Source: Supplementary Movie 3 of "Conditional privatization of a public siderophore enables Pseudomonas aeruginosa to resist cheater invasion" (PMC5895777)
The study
The authors image pyoverdine, a naturally fluorescent iron-scavenging molecule made by P. aeruginosa, in single bacteria under violet-laser or antibiotic stress, and compare wild-type cells with mutants that cannot make it or take it up.

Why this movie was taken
It is the wild-type case in a set of movies of different strains under the same kind of stress. The bacteria are in a flow cell with flowing minimal medium at 30 °C and, according to the matching figure, are exposed to 405 nm light at 3.00 mW per square cm for 5 h. Bright field (gray) is overlaid with spinning-disc confocal channels: blue, pyoverdine; bluish green, H2DCFDA, a dye reporting reactive oxygen species; vermillion, propidium iodide, a stain for damaged cells. Single panel; the printed clock runs from 00:00:00 to 05:00:00 over 16 frames, about 20 min apart if evenly spaced. Scale bar 2 µm in the movie list, but 4 µm in the matching figure, so its length is unsure.

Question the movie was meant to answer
How do the three fluorescence signals in individual wild-type cells behave during prolonged violet light?

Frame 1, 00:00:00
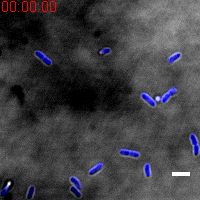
These are wild-type *Pseudomonas aeruginosa* rods settled in a flow cell. From other work, the cells build a pyoverdine precursor in the cytoplasm, mature it into the fluorescent siderophore in the periplasm, then export it to capture Fe³⁺. The receptor FpvA brings the iron-loaded form back, the iron is released in the periplasm, and pyoverdine is recycled. Bound iron quenches its fluorescence, so the signal mainly reports iron-free pyoverdine held by each cell, while flow should carry much of the secreted pool away.

The experiment asks how this pool behaves as violet light stresses the cells. Such light can excite endogenous porphyrins and flavins, generating reactive oxygen species that free iron can worsen through Fenton chemistry. H2DCFDA reports that oxidation; propidium iodide enters once membranes fail.

At the start, every rod carries pyoverdine, but unequally: those toward the lower left are dimmer. The stronger signal along many cell edges and across mid-cell constrictions fits a periplasmic store. Several constricted rods appear to be dividing, so the population was probably growing recently. No H2DCFDA or propidium iodide signal is evident, so oxidation and membrane damage are below visible levels. Two rods with one bright, out-of-focus end are probably tilted, attached by a pole.

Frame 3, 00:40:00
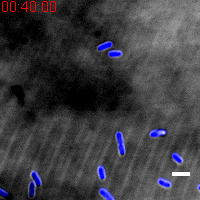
The population now carries more iron-free pyoverdine per cell. Most rods glow strongly across their whole width, where at the start the signal followed the edges around a darker interior. The rise is already clear at 20 minutes and holds at 40. Synthesis or retention probably exceeds export, perhaps as an early response to light. The filled-in interior does not prove cytoplasmic pyoverdine, because a bright periplasm above and below focus, or display saturation, could look the same.

The cells were not settled, as I first said: rods occupy new positions each time, so they move, probably by type IV pili or by detaching and reattaching in the flow. I therefore compare populations, not tracked individuals. Since dimmer rods keep appearing near the lower-left corner, uneven illumination may explain the inequality I attributed to cells.

One long rod is constricted at mid-cell, so division may still be under way. H2DCFDA and propidium iodide remain undetectable, so the pyoverdine rise precedes any visible oxidation or membrane damage.

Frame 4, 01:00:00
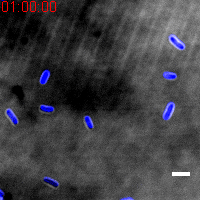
The rods appear to hold the larger pyoverdine pool rather than keep adding to it. Their signal remains strong across most cell bodies, about as at 40 minutes, which suggests that synthesis and recycling now balance export and loss to the flow, although display saturation could hide a further rise.

No rod arrangement carries over, so cells are probably still moving or being exchanged with the flow. The large dark patches stay fixed because they are optical shading, so they cannot prove that the same area is imaged; in a companion movie taken the same way, however, one attached rod holds its place while most others rearrange. A different rod near the lower-left corner is again dim, with pyoverdine clearest along its edge, which strengthens the case for uneven illumination there.

The rods keep intact outlines, and neither H2DCFDA nor propidium iodide is visible. After an hour, antioxidant defences are probably still containing any light-generated oxidants, and membranes exclude the dye. No obvious mid-cell constriction appears here, but these few rods cannot show whether division has slowed.

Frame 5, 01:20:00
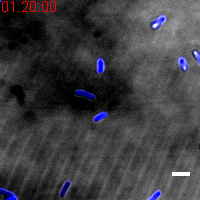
Most cells still hold a large iron-free pyoverdine pool, but they no longer look uniformly loaded. A long rod near the centre carries much less signal than two strongly fluorescent rods a few cell widths away. Shading toward the lower-left corner cannot easily explain this, so my uneven-illumination account is at best partial, although a rod near that corner is dim again: some of the inequality is probably between cells. The dim rod may make or recycle less siderophore, export more, hold more of it quenched by iron, or have bleached. Since cells move and are exchanged between time points, I cannot say whether this cell lost pyoverdine or always had little.

Three rods toward the upper right have one nearly white end, most likely bright-field lensing by tilted cells attached at a pole rather than a concentrated store of siderophore. H2DCFDA and propidium iodide remain undetectable even in the dim rods, so low pyoverdine does not yet coincide with visible oxidation or membrane failure.

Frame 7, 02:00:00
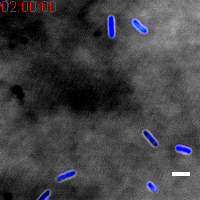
The first clear oxidative stress has appeared, in one cell rather than across the population. A slightly bent rod near the top now shows H2DCFDA signal along its interior, which fits a dye that, from other work, is trapped in the cytoplasm by esterases and fluoresces once oxidised. A rod of the same length in nearly the same place carried a barely detectable trace at 01:40, so oxidation probably began before it was obvious. Light-generated oxidants have probably begun to outpace this cell's catalases and other defences. Its pyoverdine remains strong and propidium iodide is absent, so oxidation is detectable before any visible membrane failure or pyoverdine loss. Bleed-through from exceptionally abundant pyoverdine remains possible, since a neighbour that looks equally loaded lacks the signal but may be saturated.

Pyoverdine inequality persists: a dim rod lies beside a strongly loaded one on the right, well away from the lower-left corner, which strengthens the case for real differences between cells. The dim rods show no H2DCFDA, so low pyoverdine here does not mark the oxidised cell. One cell cannot establish a population trend.

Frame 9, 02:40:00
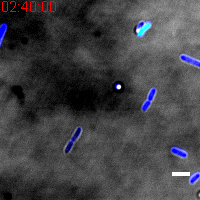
Oxidative stress is probably deepening in one cell while its neighbours stay below visible H2DCFDA levels. The rod near the top remains in nearly the same place, pivoting between time points, and its H2DCFDA signal roughly triples by 02:20 and rises again by 02:40, when it fills most of the cell. Because dye oxidation is largely irreversible, this reports accumulated oxidation, not the current oxidant level. Pyoverdine-rich rods lacking the signal make bleed-through less likely, and a rod now touching this one also lacks it, so the difference is probably within the cell: weaker defences, more photosensitiser or more dye. Propidium iodide remains absent, so there is no visible membrane failure.

Another strongly loaded rod at the right also stays close to its place, so one field is being imaged in which some cells pivot while others move or are exchanged.

Two rods are deeply constricted at mid-cell, one rich in pyoverdine and one dim, so division is probably continuing at either pyoverdine level.

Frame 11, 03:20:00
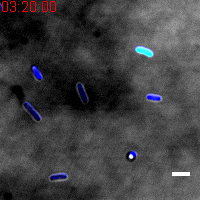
Oxidation remains confined to one visible cell, whose accumulated H2DCFDA signal fills its interior by 03:00 and stays strong at 03:20; saturation could hide a further rise. A pyoverdine rim surrounds this signal, fitting a siderophore-loaded periplasm around a dye-filled cytoplasm. The rod, probably the same one, has moved about a cell length since 03:00, and a smaller strongly loaded rod below it has shifted almost as far in the same direction while turning. Drift of the sample or a shared push from the flow explains this better than twitching by one cell. The oxidised rod's outline is intact and propidium iodide remains absent, so prolonged oxidation has not visibly breached its membrane.

Dim rods make up about half the few cells, with pyoverdine clearest along their edges, as in many cells at the start. They lie in the left half of the field, so uneven illumination may contribute. They may also be newcomers that have received little light and not yet built up pyoverdine, although loss from resident cells remains possible. Exposure history may therefore explain the oxidised cell too, weakening my inference that its difference must be intrinsic.

The pyoverdine-rich constricted rod of 02:40 was replaced at 03:00 by two strongly loaded rods about half its length, on either side of its former place. It may have divided, but the halves are far apart and newcomers could look the same.

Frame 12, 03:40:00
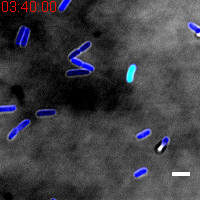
Cell turnover now dominates what this field shows: visible rods roughly double in 20 minutes and none but the oxidised cell can be matched confidently. That is too fast for growth in minimal medium, so most are probably arrivals. Dim rods fall to a minority, so their larger share at 03:20 was probably a sampling effect, not a population losing pyoverdine.

Three rods are deeply constricted at mid-cell, so some cells appear to be dividing after more than three hours, though newcomers may have had little exposure. In each, the two halves carry similar pyoverdine while touching neighbours differ sharply, suggesting that the level belongs to the whole cell and is shared between future daughters. Local illumination cannot explain that contrast.

The H2DCFDA-positive rod, probably the same cell, has turned and moved over a cell length. Its oxidation signal and pyoverdine rim persist, and propidium iodide remains absent from every rod, so no membrane failure is visible.

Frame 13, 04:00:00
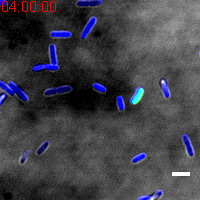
Oxidative damage still has not spread beyond the one H2DCFDA-positive cell, at least as far as the dye can show after four hours. This rod, probably the same one, has moved over a cell length again, and a small strongly loaded rod below it has shifted almost equally in the same direction while keeping its tilt. A common cause, such as sample drift or the flow, is therefore likelier than movement by the oxidised cell alone. Its H2DCFDA signal now lies along one side and its pyoverdine along the other. A small movement between channel exposures explains this better than one-sided oxidation or dye leakage. Such offsets, and blur from saturated pyoverdine, make the rim I read as periplasm at 03:20 weaker evidence than I suggested.

Most other rods are rearranged again and cannot be matched confidently, so exchange continues. Most carry strong pyoverdine; two small rods toward the lower left have little, and one of them very little, yet show neither H2DCFDA nor propidium iodide. Low pyoverdine therefore still does not coincide with visible stress, though these cells may have arrived recently or lie in weaker light, since rods in that corner have been dim at many times. No rod takes up propidium iodide, so membranes appear intact, including the oxidised cell's.

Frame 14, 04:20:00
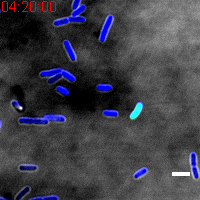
The oxidised cell has gone another 20 minutes without clear membrane failure: its H2DCFDA signal again fills most of the body, overlapping its pyoverdine, and no rod visibly takes up propidium iodide. The lost one-sidedness supports my view that movement between exposures, not local oxidation, split the signals at 04:00.

The oxidised rod and the strongly loaded rod below it have again shifted by nearly the same distance in the same direction, keeping their tilts, which supports attached cells carried by a common drift. A rod at the far right, less certainly matched, has moved roughly likewise and is now longer and deeply constricted at mid-cell, probably dividing after long exposure. It shows no H2DCFDA.

Elsewhere, cells still exchange, and a dim rod touches strongly loaded neighbours, so pyoverdine inequality persists.

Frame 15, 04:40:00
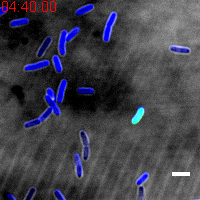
The oxidised cell may now be losing its membrane barrier. Its accumulated H2DCFDA signal still fills most of the body, with pyoverdine visible at one end, but its interior is no longer dark in the channel that carries propidium iodide: it has risen toward the surrounding level, faintly and in patches, while other rods stay dark inside. This fits the first slight dye entry after more than two and a half hours of detectable oxidation. Spill from a very strong H2DCFDA signal or a loss of the cell's bright-field contrast could look similar, so the change is only suggestive. No other rod shows it.

This rod and the strongly loaded one below it again shift together by a similar small distance, though the lower rod turns a little, which still fits attached cells in a drifting sample.

Around them, exchange continues. The deeply constricted rod at the far right has gone, though drift alone should have left it in view, so its division cannot be followed. Two other rods below the centre are constricted at mid-cell, so some cells are probably still dividing. One is dim throughout; the other has unequal halves, perhaps from tilt, which weakens my claim that future daughters share pyoverdine evenly. Strongly loaded and dim cells still coexist, and the dim ones show no visible oxidation.

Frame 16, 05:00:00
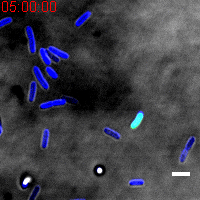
After five hours of violet light, oxidative stress is still visible in only one cell, and that cell now probably takes up a little propidium iodide. Its H2DCFDA signal fills most of the body, while its interior in the propidium iodide channel has gone on brightening since 04:40 and now slightly exceeds its surroundings, in specks; the other rods I can compare stay darker inside than their surroundings. A slow, weak membrane failure after about three hours of oxidation fits this, although spill from the intense H2DCFDA signal is not excluded. Its outline and length are unchanged, so it has not visibly lysed. Most other rods keep a large iron-free pyoverdine pool, while two dim ones touch strongly loaded neighbours without visible oxidation.

The oxidised cell keeps its tilt and shifts slightly, and the rod below it, if the same, has swung nearly flat. Pivoting on one attached pole during a small common drift would explain both. Other rods are rearranged again. Two are constricted at mid-cell, one with unequal halves, further weakening even sharing of pyoverdine between daughters.

Wild-type cells thus raise pyoverdine early and mostly keep it high, with rare oxidation. Holding iron away from Fenton chemistry could be protective, but that needs the mutants, and exchange means many cells here probably received less than five hours of light.

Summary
*P. aeruginosa* matures pyoverdine in its periplasm (PMC6206403), exports it to capture iron and recycles it after uptake. Because iron quenches its fluorescence, the signal mainly reports each cell's iron-free pool. At 00:00 all rods carried some, often clearest along the edges. By 00:20–00:40 most glowed across their width, so synthesis or retention probably outran export. The signal then stayed high in many cells, while dim rods coexisted from 01:20, making up about half the few cells visible at 03:20 and a minority again by 03:40. Dim rods were commonest near the lower-left corner throughout.

Oxidation was barely detectable at 01:40 and clear by 02:00, in one cell. Its H2DCFDA signal strengthened to 02:40, filled the interior by 03:00 and persisted to 05:00. Since the dye accumulates oxidation, persistence need not mean continuing oxidant production. At 04:40–05:00 the same cell brightened faintly and patchily in the propidium iodide channel, probably the start of membrane failure; no other rod visibly did. Constricted rods at many times suggest that division continued, while cells arrived, left and rearranged.

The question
The movie answers this partly. Pyoverdine rises early (00:00 against 00:20–00:40) and then stays high in most cells but very unequal (01:20, 03:20, 05:00). H2DCFDA appears in one rod, clearly from 02:00 to 05:00. Propidium iodide stays undetectable until that rod shows a weak rise at 04:40 and 05:00, so strong pyoverdine comes first, then oxidation, then possibly a leaky membrane. The weak rise could instead be spill from H2DCFDA. Dim rods show neither stress signal.

Cell exchange prevents individual histories for nearly all rods, many of which probably received less than five hours of light. Display saturation hides further pyoverdine changes. In a companion movie of cells showing no pyoverdine, most rods carry H2DCFDA or propidium iodide by 05:00. That fits protection, but without an unlit control this movie shows neither light as the cause of the rise nor protection by pyoverdine.

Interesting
The oxidised rod barely lengthened between 02:00 and 05:00 and showed no constriction, although other rods were constricted. Oxidative damage may have arrested its growth before its membrane began to fail. I am moderately sure of the observation, less of the cause. Tracking attached cells, then returning them to darkness, would show whether arrest follows oxidation and reverses.

Constricted rods seem longer from 02:40 on: about 1.5 scale-bar lengths, against 1.1 at the start. Division may be delayed, perhaps through the SOS response, or arriving cells may differ. Few cells make this tentative. Measuring length at division with and without light, using an SOS reporter and a *recA* mutant, would test it.

Touching rods differ sharply in pyoverdine (05:00), so part of the inequality belongs to cells; I am fairly sure. Clonal *P. aeruginosa* cells are known to differ in siderophore gene expression (PMC9170778). But from 00:20 about three-quarters of rods near the lower-left corner are dim, against almost none at the right, so uneven light or the place where newcomers settle probably adds to it. A *pvdA* promoter reporter with lineage tracking, plus an iron chelator to relieve quenching and a flat-field image, would separate these.

